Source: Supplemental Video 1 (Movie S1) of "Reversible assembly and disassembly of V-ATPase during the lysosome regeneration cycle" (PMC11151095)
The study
The authors use normal rat kidney (NRK) fibroblasts to ask how the proton-pumping V-ATPase is regulated when endosomes fuse with lysosomes to form endolysosomes, and when lysosomes are re-formed from these. Cells fed 30 mM sucrose for 24 h form sucrosomes, which are swollen endolysosomes. Giving the enzyme invertase, which cells take up, then starts lysosome reformation roughly synchronously.

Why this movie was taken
To follow one V-ATPase subunit in a live cell during reformation. A clonal line stably expresses V1G1-EGFP (green), a subunit of the V1 part of the pump, which can be cytosolic or membrane-bound. Magic Red cathepsin B substrate (red) reports compartments with active cathepsin B. The cell contained sucrosomes and had been incubated with 0.5 mg/ml invertase for 1 h. Single-panel confocal time lapse, 119 frames; the printed clock runs from 00:00 to 10:25 (read as min:s, about 5 s per frame; units not stated). Scale bar 5 µm.

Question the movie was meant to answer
Where is V1G1-EGFP, and how do the labelled compartments behave over time, after invertase is given?

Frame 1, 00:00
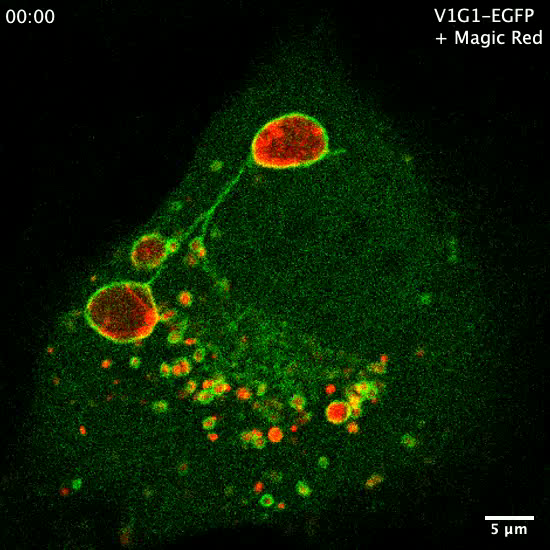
The V-ATPase acidifies endosomes and endolysosomes. Its membrane-embedded Vo sector carries protons, and its cytosolic V1 sector hydrolyses ATP to drive them, so pumping requires V1 to be docked on Vo. In NRK cells, lysosomes fuse with late endosomes to form acidic, cathepsin-active endolysosomes, from which tubulation and content condensation regenerate non-acidic, cathepsin-inactive storage lysosomes (PMC5026700). Here undigested sucrose has osmotically swollen the endolysosomes. Invertase splits it into sugars that can leave, so the organelles should lose water and have surplus membrane to shed. The movie asks where V1 resides as this happens.

After an hour of invertase, reformation appears under way but incomplete. Two sucrosomes are still 5–8 µm across, with V1G1 outlining their membranes and cleaved Magic Red filling their lumens, so they are probably assembled, acidic and proteolytic. In the outer sucrosome, near the cell edge, product is uneven, with a dense crescent and a band across the lumen. Thin V1G1-positive tubules with little visible Magic Red extend from both: a branched one over 10 µm long and a 2 µm one from the upper sucrosome, and one from the outer sucrosome that runs beside the small sucrosome toward the long tubule, perhaps meeting it. V1 is therefore on tubules too. The smaller organelles, mostly clustered beside the nucleus, are mixed: many have V1G1 rims around Magic Red, some have rims with little Magic Red, and some Magic Red puncta have little V1G1. Those last could be losing V1 on the way to becoming storage lysosomes while retaining product, though one frame cannot show their origin. Diffuse V1G1 signal indicates a cytosolic pool.

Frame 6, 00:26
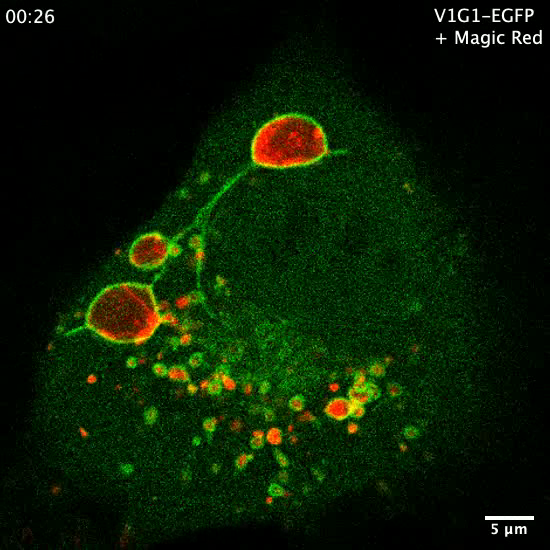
The sucrosomes are actively tubulating and keep V1 on the emerging membrane. The sucrosome nearest the cell edge draws out a new V1G1-positive tubule from its outer side: little more than a point at first, it reaches about 2–3 µm within roughly 10 s. That speed and straightness suggest pulling by a microtubule motor, probably a kinesin, though neither is labelled. Little Magic Red is visible in the tubule, but so thin a lumen would hold little product, so this need not mean inactive cathepsin.

The branch running from the upper sucrosome's tubule beside the nucleus can now be followed several micrometres further, past small Magic Red organelles, through extension or by swinging into the focal plane. No scission is clear. The sucrosomes keep their size and continuous V1G1 rims, so tubulation is proceeding without visible V1 loss. Smaller organelles shift and jostle but keep their mixed labelling; none can be traced to a tubule.

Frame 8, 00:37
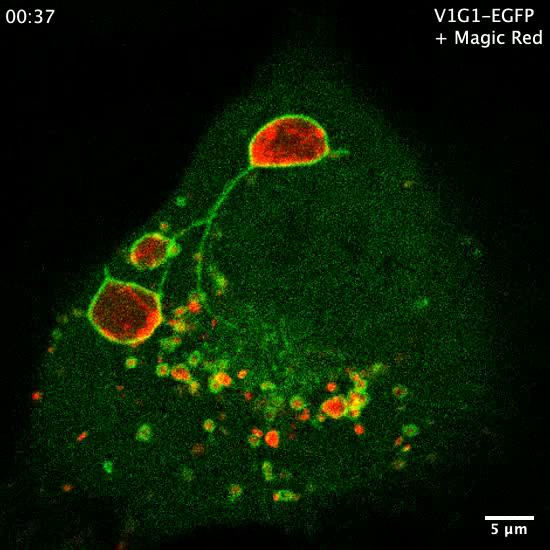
Tubulation is a dynamic trial process here: the sucrosomes put out and lose tubules within seconds. The outward tubule on the sucrosome nearest the cell edge is gone by 00:31, through retraction, scission or leaving the focal plane. A V1G1 punctum near its former tip was already there before the tubule formed, so it is not evidence that a piece was released. Meanwhile a new V1G1-positive spike rises from the same sucrosome toward the cell margin, reaching about 1–1.5 µm by 00:37 and drawing the membrane into a sharp peak. A round organelle this easily made angular probably has slack membrane, as expected if it is losing water, with motors pulling at points.

The sucrosome's Magic Red-containing point toward the perinuclear organelles also rounds off, without a traceable product. The long tubule's fork opens into a wider Y, suggesting that its arms are pulled separately. V1G1 stays on both rims and tubules, so remodelling still occurs without visible V1 release.

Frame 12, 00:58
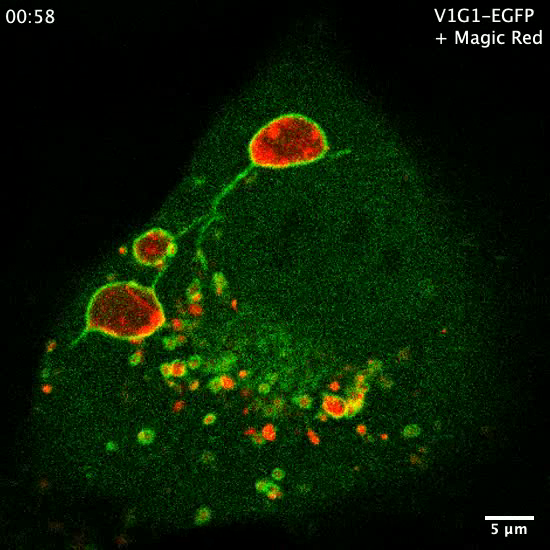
The sucrosome nearest the cell edge keeps remodelling by moving its pulling sites rather than steadily lengthening one tubule. Its spike toward the cell margin is lost by 00:42 and the membrane there relaxes into a smooth curve, while a new V1G1-positive point, just over 1 µm long, rises a few micrometres away on the outer side. It withdraws almost to the rim by 00:47, then extends to over 2 µm by 00:53 and nearly 3 µm by 00:58. A failed pull followed by a run would fit motors that slip once and then gather in enough number to overcome membrane tension, though motors are not labelled.

The long tubule from the upper sucrosome appears to lose tension. Its stem becomes wavy, and its inner arm, which had reached the perinuclear organelles, now ends several micrometres short of them. A distal hold has probably let go, by retraction or scission; a drift in focus could also hide the end, and no released fragment can be traced.

V1G1 remains on rims and tubules, and neither large sucrosome measurably shrinks.

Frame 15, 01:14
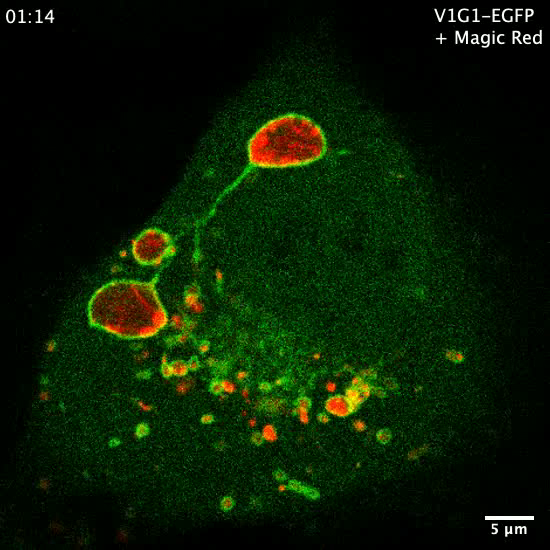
Remodelling now also shows among the small organelles. Near the cell's lower edge, a cluster of V1G1-rimmed organelles gives way within about 10 s to a V1G1-bounded rod roughly 3.5 µm long. At 01:08 it overlaps some Magic Red; by 01:14 a Magic Red punctum sits beside one end while most of the rod holds little. It could be one organelle stretched into a tubule, neighbours that fused, or separate organelles lined up end to end; separation of content from V1-bearing membrane is possible, but scission is unresolved.

Below the nucleus, a Magic Red organelle with little V1G1 appears to move about 2.5 µm in 5 s to a V1G1-rimmed neighbour and stays beside it for about 10 s without their labels merging, suggesting tethering rather than full fusion.

The outer sucrosome loses its tubule toward the cell edge by 01:03, while its inner tubule, running up beside the small sucrosome, stays. The long tubule's outer arm fades, while its inner arm, briefly seeming detached, looks continuous again, so a focus shift may explain that gap. V1G1 still outlines the sucrosomes.

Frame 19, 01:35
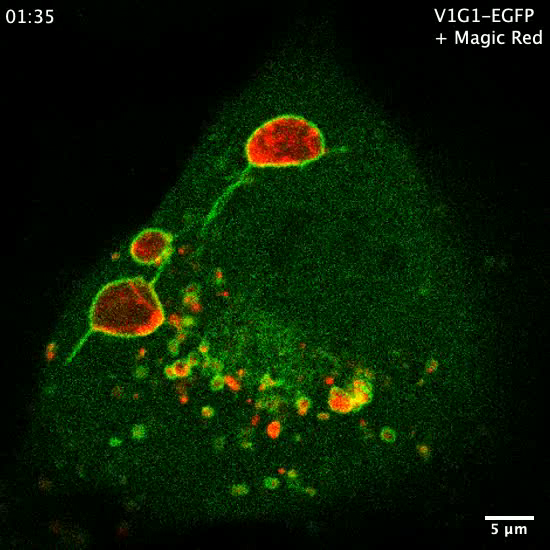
The outer sucrosome now sustains its pull toward the cell margin. A V1G1-positive point on that side grows and shrinks until 01:24, then runs out to about 2 µm by 01:30 and 4 µm by 01:35, drawing the sucrosome's corner into a taper. About 0.4 µm/s suits a microtubule motor, and V1 stays along the tubule's whole visible length.

The lower-edge rod does not last: by 01:19 it has become separate rounded V1G1 organelles with Magic Red puncta beside them, which string out by 01:24 and then regroup. That favours neighbours that had only lined up, though fission would look similar.

The upper sucrosome's long tubule loses its visible inner arm again, by retraction, scission or a focus shift. On the nuclear side its short V1G1-positive tubule, about 2 µm long since the start, persists and now looks continuous with the rim after seeming detached. The outer sucrosome's inner tubule beside the small sucrosome also stays. Some tubules are therefore stable while others a few micrometres away turn over in seconds, which suggests that their tips, not the whole organelle, decide how long they last. Both large sucrosomes keep V1G1 and their approximate size.

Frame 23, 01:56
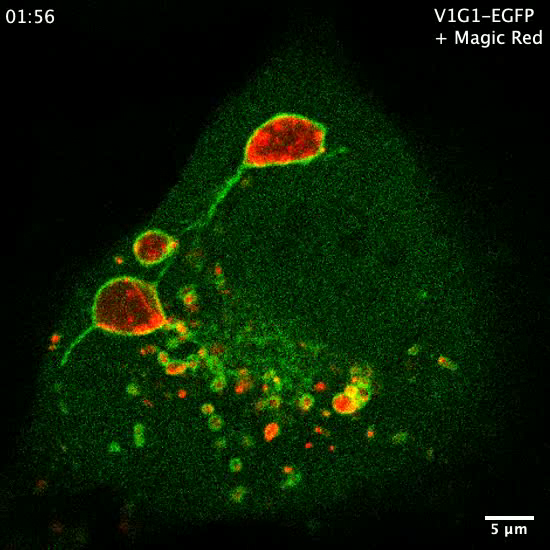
The outer sucrosome goes through a full cycle of tubule growth, loss and regrowth, with the best sign so far of a piece left behind. Its V1G1-positive tubule lengthens from about 4 to over 6 µm by 01:40 and carries a bright bead at its tip. By 01:46 the tubule is gone and the membrane has rounded smooth, but a V1G1 punctum without visible Magic Red remains within about 0.5 µm of where the bead had been, fading by 01:51. Scission near the tip, with the rest recoiling, would explain this; so would a separate organelle that the tip had touched, since another V1G1 body lies close by. A new tubule leaves the same corner by 01:51 and reaches about 5 µm by 01:56, which suggests that motors reused one microtubule track.

The upper sucrosome is drawn into a teardrop toward its long tubule, now straighter and reaching toward the small sucrosome, so tension has probably returned. Contact there is not certain.

Facing the perinuclear organelles, the outer sucrosome's Magic Red-rich point sharpens until it abuts small organelles carrying both labels, some of which now form a ring. This could be tethering, transient fusion or budding; no content transfer is evident. V1G1 persists on rims and tubules, so even repeated tubule loss has not clearly depleted V1 from the parent membrane.

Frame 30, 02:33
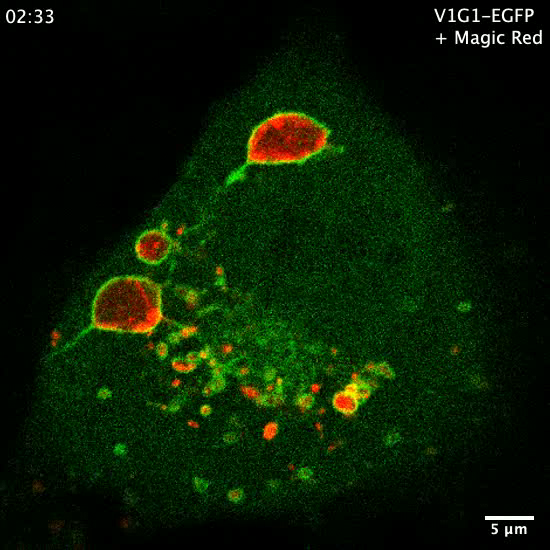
The upper sucrosome is reeling in, or losing sight of, the long tubule it had kept until now. The tubule stays drawn out to roughly 7–8 µm through 02:07, thins and fades distally by 02:17–02:23, and by 02:33 only a thick, V1G1-rich stump about 3 µm long remains, with faint strands beyond. Membrane piling up at the neck favours recoil after tension was lost, though scission of the far part is not excluded and the strands may be a thinned remainder. V1 evidently stays on this membrane. The stump holds only about a tenth of the Magic Red signal of the parent lumen, so either content is kept out or this is collapsed, folded membrane with little lumen. After the same treatment, other NRK cells made Magic Red-positive tubules (PMC5026700), so exclusion is not a rule.

At 02:01 a second tubule, about 3 µm long, shows for one frame beside the upper sucrosome's lasting nuclear-side one, so a whole trial can fit within 10 s.

Facing the perinuclear organelles, the outer sucrosome's point backs off by 02:07, then from 02:23 a thin, Magic Red-containing thread spans the gap to a small organelle carrying both labels. This could be a narrow fusion bridge or a tubule merely touching it; no transfer is evident. Its marginal tubule shortens and regrows from the same corner, fitting reuse of one track.

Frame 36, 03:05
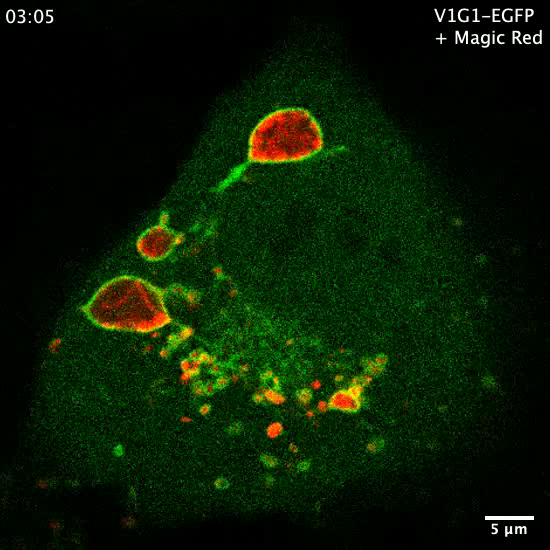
Tension on the sucrosomes is shifting from long tubules to broad shape changes of the whole organelle. The outer sucrosome keeps a marginal V1G1-positive tubule of about 3 µm until 02:54, then it shrinks to a short point by 03:05. No fragment is evident, so stepwise retraction is likely. Its inner tubule beside the small sucrosome, present since the start, breaks up and is gone by 02:50, ending the one lasting link, real or apparent, between these two organelles. The Magic Red thread toward the perinuclear organelles is no longer distinct by 02:44; the membrane there then sharpens into a content-rich point, so any bridge was brief. Pulled at both ends, the sucrosome becomes lemon-shaped.

Smaller endolysosomes now deform too. The small sucrosome becomes angular, drawn toward two bordering puncta, while the bright organelle beyond the perinuclear cluster goes from round to pointed by 02:54, with Magic Red puncta lined up at its tip. Similar puncta were already nearby, so tethering or fusion is as plausible as budding.

The upper sucrosome's V1G1-rich, Magic Red-poor stump persists and lengthens slightly, so its low content is not momentary. V1G1 remains on all these membranes.

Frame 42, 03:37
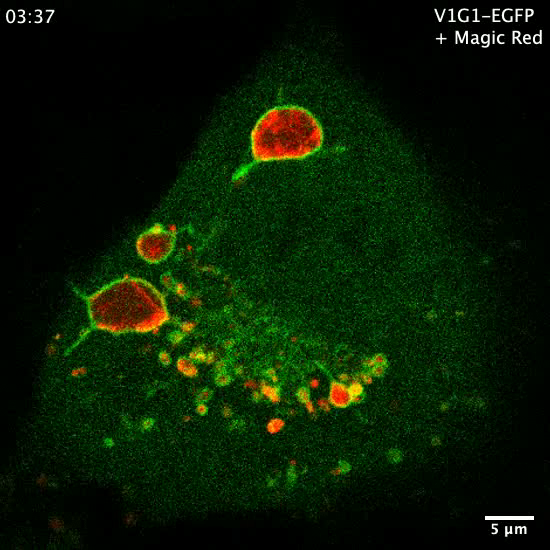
The sucrosomes return to fine tubulation, and a smaller endolysosome now clearly joins them. The outer sucrosome's marginal point gives way to a V1G1-positive tubule from its upper shoulder by 03:16. A second, nearly 4 µm long, appears from its lower corner between 03:32 and 03:37. Two tubules at once suggest independent pulling along different microtubules, and so fast an appearance fits motor-driven growth, or a tubule swinging into focus.

The upper sucrosome's stump briefly trails a thin thread toward the small sucrosome, then shortens to a blunt, V1G1-rich protrusion about 3 µm long as the corner behind it rounds off. This looks like recoil, yet at 03:37 a fainter V1G1 thread runs from the protrusion along the nuclear edge toward the perinuclear organelles. Part of the old tubule may therefore survive, stretched too thin to see well, and the thick part would be membrane gathered at its base. It still holds little Magic Red.

The bright endolysosome beyond the perinuclear cluster rounds up and from 03:21 sends a V1G1-positive, Magic Red-poor tubule toward the nucleus, about 3 µm long. Its former tip now looks like a separate rounded neighbour; overlap, tethering and budding all remain possible. V1G1 remains on the large rims.

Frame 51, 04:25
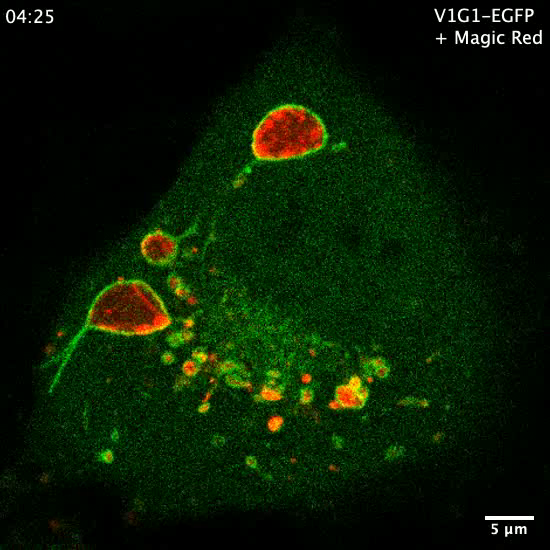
The sucrosomes are now putting more of their membrane into sustained tubules, and some of it may be coming off. The outer sucrosome loses its shoulder tubule by about 04:09 while the lower-corner tubule grows from 4 to roughly 8 µm, with a fainter strand diverging from it. The whole organelle tapers into it, so the pull probably now falls on one site. V1G1 lines the full length. Inside, Magic Red product keeps the arrangement it had at the start, a band across the lumen and a dense perinuclear-facing corner, so the content is not visibly condensing further.

The upper sucrosome's stump thins, trails a thread toward the perinuclear organelles around 04:09, and by 04:25 is a row of beads, the farthest containing Magic Red. Pearling before scission could do this, but a content-bearing organelle already beside the tip is equally plausible. On its other side, the lasting short tubule seems detached from the rim: scission, or a link out of focus.

The small sucrosome also extends a V1G1 tubule, about 2–3 µm long, toward the nucleus, and the bright endolysosome beyond the cluster shows a tubule of nearly 4 µm at 04:09 that is gone 5 s later. All three rims keep V1G1, but their signal above the cytosol is now 10–20% below the start while the cytosol is unchanged. That could be early V1 loss, spreading onto tubules, or bleaching.

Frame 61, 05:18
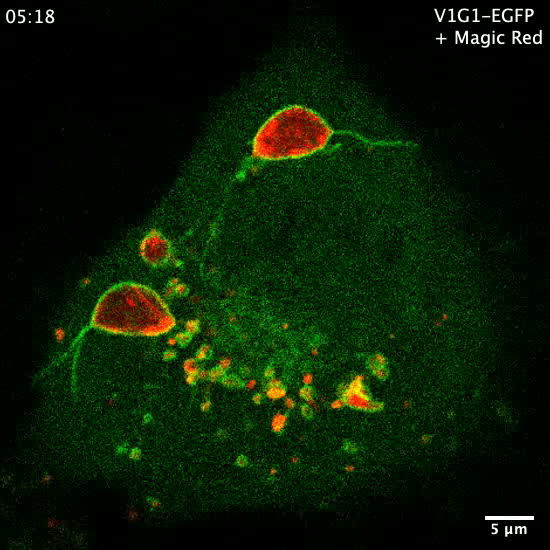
The sucrosomes are now pulled in more directions at once, and V1 covers every tubule they form. The upper sucrosome sends a V1G1-positive tubule from its far side, already about 2–3 µm long at 04:46. It stalls at about 3.5 µm, then runs to roughly 9 µm between 05:07 and 05:18, about 0.5 µm/s, as motor pulling would produce; its wavy course suggests low tension. The short strand nearby again seems to join the rim, so its gap at 04:25 was probably not scission. On the opposite side, the beaded stump briefly continues at 04:46 as a fine V1G1 tubule reaching the perinuclear organelles, then looks short and V1G1-rich again. The old tubule was thus probably never fully cut, only too thin or out of focus.

The outer sucrosome's tubule opens into a Y with two long arms, probably pulled along separate microtubules. The bright endolysosome beyond the perinuclear cluster becomes triangular and extends a mostly Magic Red-poor tubule of about 4 µm by 05:07, reduced to a stub by 05:18.

The small sucrosome loses its clear tubule and its section shrinks by about a quarter from the start, through membrane or water loss, or a focus shift. V1G1 stays on all rims, though 15–20% weaker than at the start.

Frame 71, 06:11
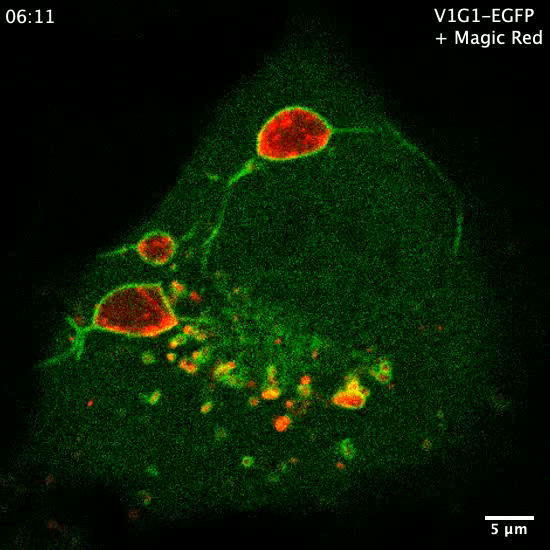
The sucrosomes now commit more membrane to long, persistent tubules. The upper sucrosome's far-side tubule runs from about 9 to 14 µm by 05:28, slips back to 10–11 µm until 05:44, then curves around the nuclear side to more than 20 µm. Growth in runs and slips along a smooth arc fits motors that sometimes lose hold of a microtubule. V1G1 marks it to the tip with almost no Magic Red; its faint stretch could be a dip out of focus or a break.

The upper sucrosome's stump draws out again into an 11–12 µm tubule toward the perinuclear organelles, along the course that was faintly marked earlier. A thread therefore probably survived the apparent recoil.

As these tubules lengthen, the upper sucrosome's section falls to about 93% of its starting area. Membrane drawn into the tubules could account for a loss of that size, though water loss or a small focus shift would also do so.

The small sucrosome is wide and round again with a new outward tubule of about 4 µm, so part of its narrowing at 05:18 was not lasting. The outer sucrosome trades its two long arms for a short-stemmed, three-pronged tubule and turns angular toward the nucleus. The endolysosome beyond the cluster becomes compact. V1G1 stays on all rims but 20–30% weaker than at the start, with the cytosol unchanged.

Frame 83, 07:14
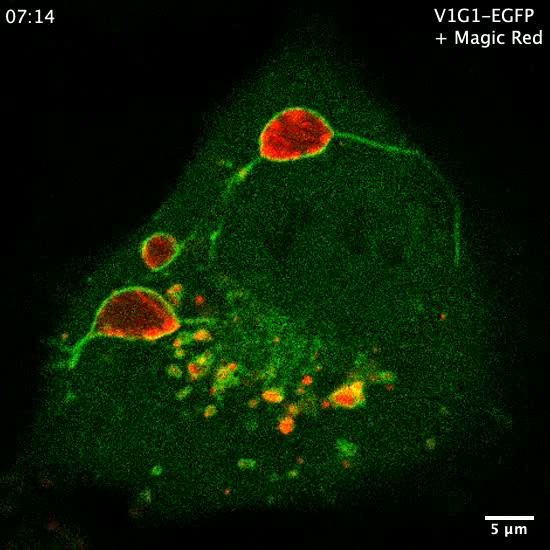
The sucrosomes have moved from trial tubules to holding a few long ones. The upper sucrosome's far-side tubule stays out for the whole minute at over 20 µm, its tip advancing only about 1 µm, so it is probably stalled or anchored. By 06:21 its faint stretch has filled in, so at 06:11 it had dipped out of focus, not broken. It later straightens to a kink, suggesting attachment partway along.

The tubule toward the perinuclear organelles also persists until 07:04, then shows a gap at 07:14; scission or defocus could explain this. Some Magic Red lies in its neck, so low content there is not absolute, unless a small organelle overlaps.

The outer sucrosome's pronged tubule simplifies to a thick stem. From 06:42 its Magic Red-rich corner holds a V1G1 tubule about 3–4 µm long with little Magic Red, so abundant product nearby does not visibly fill it. The small sucrosome loses its outward tubule and gains one toward the nucleus.

The large sucrosomes keep continuous V1G1 rims and nearly their size, with sections about 92–96% of the start. Their rim signal above the cytosol, however, is now 20–30% lower, while the cytosol and the perinuclear cluster of small organelles hold steady. Partial V1 release would do this; so would dilution into tubules or selective bleaching, so the cause is open.

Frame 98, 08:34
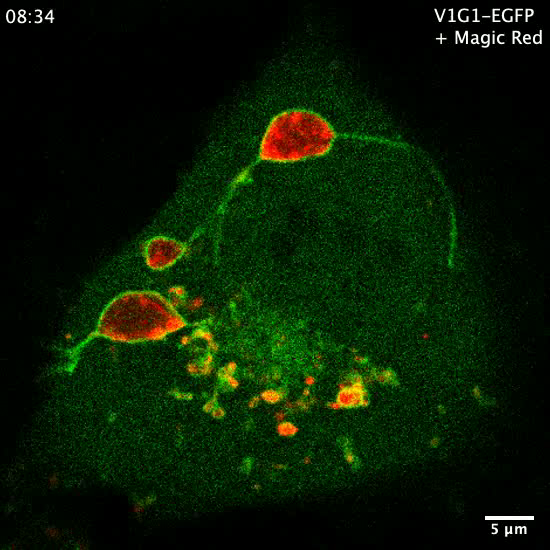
The sucrosomes are extending and resetting the tubules they have, and two tubule systems may be meeting. The upper sucrosome's tubule toward the perinuclear organelles is continuous again by 07:41, so the 07:14 gap was defocus, not scission. From about 08:23 the small sucrosome's V1G1-positive tubule converges on this one, and by 08:34 the organelle is drawn to a point. A shared microtubule track, tethering or fusion could explain that; no content transfer is evident.

The far-side tubule bends, and its tip pushes on by 3–4 µm at 08:02 through a sharp kink, then is back where it was by 08:34. A tip that leaves and returns is not firmly anchored; a motor that changes track and lets go would behave like this. The outer sucrosome does the same at the cell edge: one arm of its tubule runs out in a curve to about 8 µm by 08:02, and by 08:34 the tubule is short again. V1 lines these extensions.

Smaller organelles become more connected-looking. Beside the outer sucrosome's inner corner, organelles carrying both labels form a ring about 4–5 µm across by 07:57, which persists to 08:18 and then distorts. They could be joined by tubules or clustered around something unlabelled; a similar ring there two minutes into the movie came apart. Near the lower edge, a V1G1 patch stretches into a Magic Red-poor tubule of about 4 µm by 08:07, then shortens. V1G1 stays on all the sucrosome rims.

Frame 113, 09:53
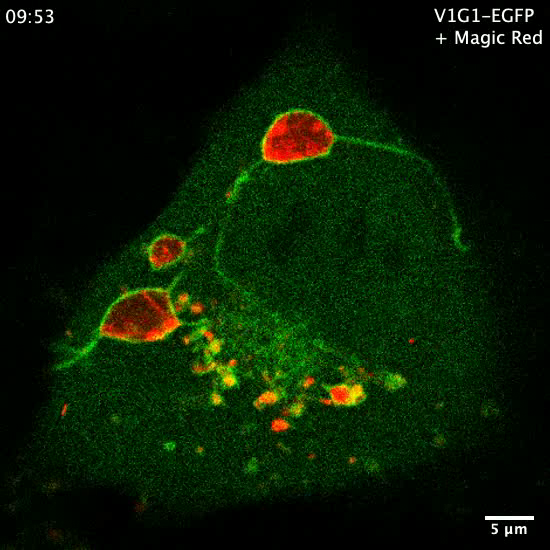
The upper sucrosome is still feeding membrane along tracks around the nucleus. Its tubule toward the perinuclear organelles, which had mostly ended beside the nucleus, turns a sharp corner by 09:16 and is clear at 09:27, continuing at least 3 µm along the nuclear edge, as a motor changing microtubules might cause, unless a hidden stretch came into focus. The far-side tubule makes two excursions: its tip is advanced at 09:16 and back by 09:27, then advances about 4–5 µm again by 09:43 and by 09:53 has fallen back 5–6 µm with a hooked end. Such recoil and slack suggest that motors at the tip repeatedly run and lose their hold. V1G1 stays to the tip.

The small sucrosome's tubule stays against the upper one until about 08:55 but now ends freely 2–3 µm out, so their half-minute convergence gave no lasting junction. The ring of small organelles opens and becomes a chain of puncta, favouring clustering over stable connection, though fission is possible.

The outer sucrosome gains a V1G1 tubule of about 2 µm toward the small sucrosome. The same flank carried a tubule along this route for the first 02:40, so the site or its track may be reused. The Magic Red band across its lumen, there since the start, now stands clear of the perinuclear-facing edge because the organelle has squared off beside it. V1G1 persists on all sucrosome rims, though still well below its starting level.

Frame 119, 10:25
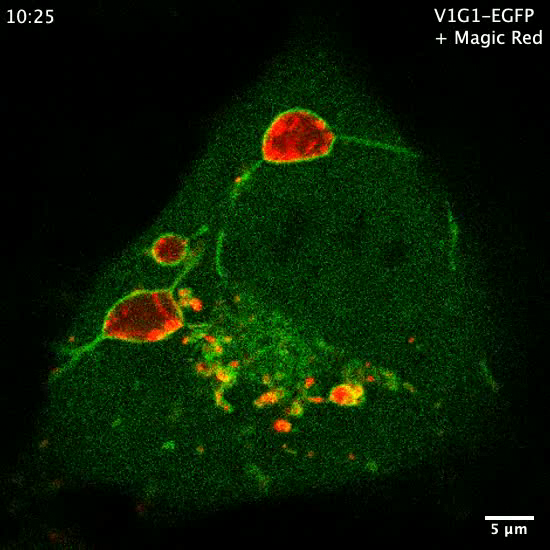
The sucrosomes end the movie still tubulating, with V1 on both parent membrane and tubules. The outer sucrosome's tubule toward the small sucrosome grows from about 2 to 4–5 µm, mostly by 10:09, and passes beside it without visible fusion. The small sucrosome rounds up, as if a pull on it eased.

The upper sucrosome's far-side tubule re-extends about 2 µm by 10:04, then from 10:14 shows a gap. Scission could explain this, but earlier gaps healed, so defocus is as likely. A V1G1 strand about 10 µm beyond the distal piece is probably a separate elongated organelle, since one lay in that spot from 07:41 to about 09:37. The opposite tubule breaks up similarly.

The Magic Red band in the outer sucrosome persists and carries no V1G1 beyond what its bright product leaks into that channel, favouring condensed content over a fold of limiting membrane. A rounded organelle at the chain's lower end stretches into a hooked tubule with Magic Red at its tip.

Over ten minutes the sucrosome rims lost about a quarter to a third of their V1G1 signal above the cytosol, and their sections shrank by roughly 5–10% in the large ones and 15–20% in the small one. The cytosol and the perinuclear cluster barely changed, so focus or bleaching alone is not an easy explanation, but neither is excluded. This fits partial V1 release, or V1-bearing membrane moving into tubules, while much V1 stays docked. No scission was proven.

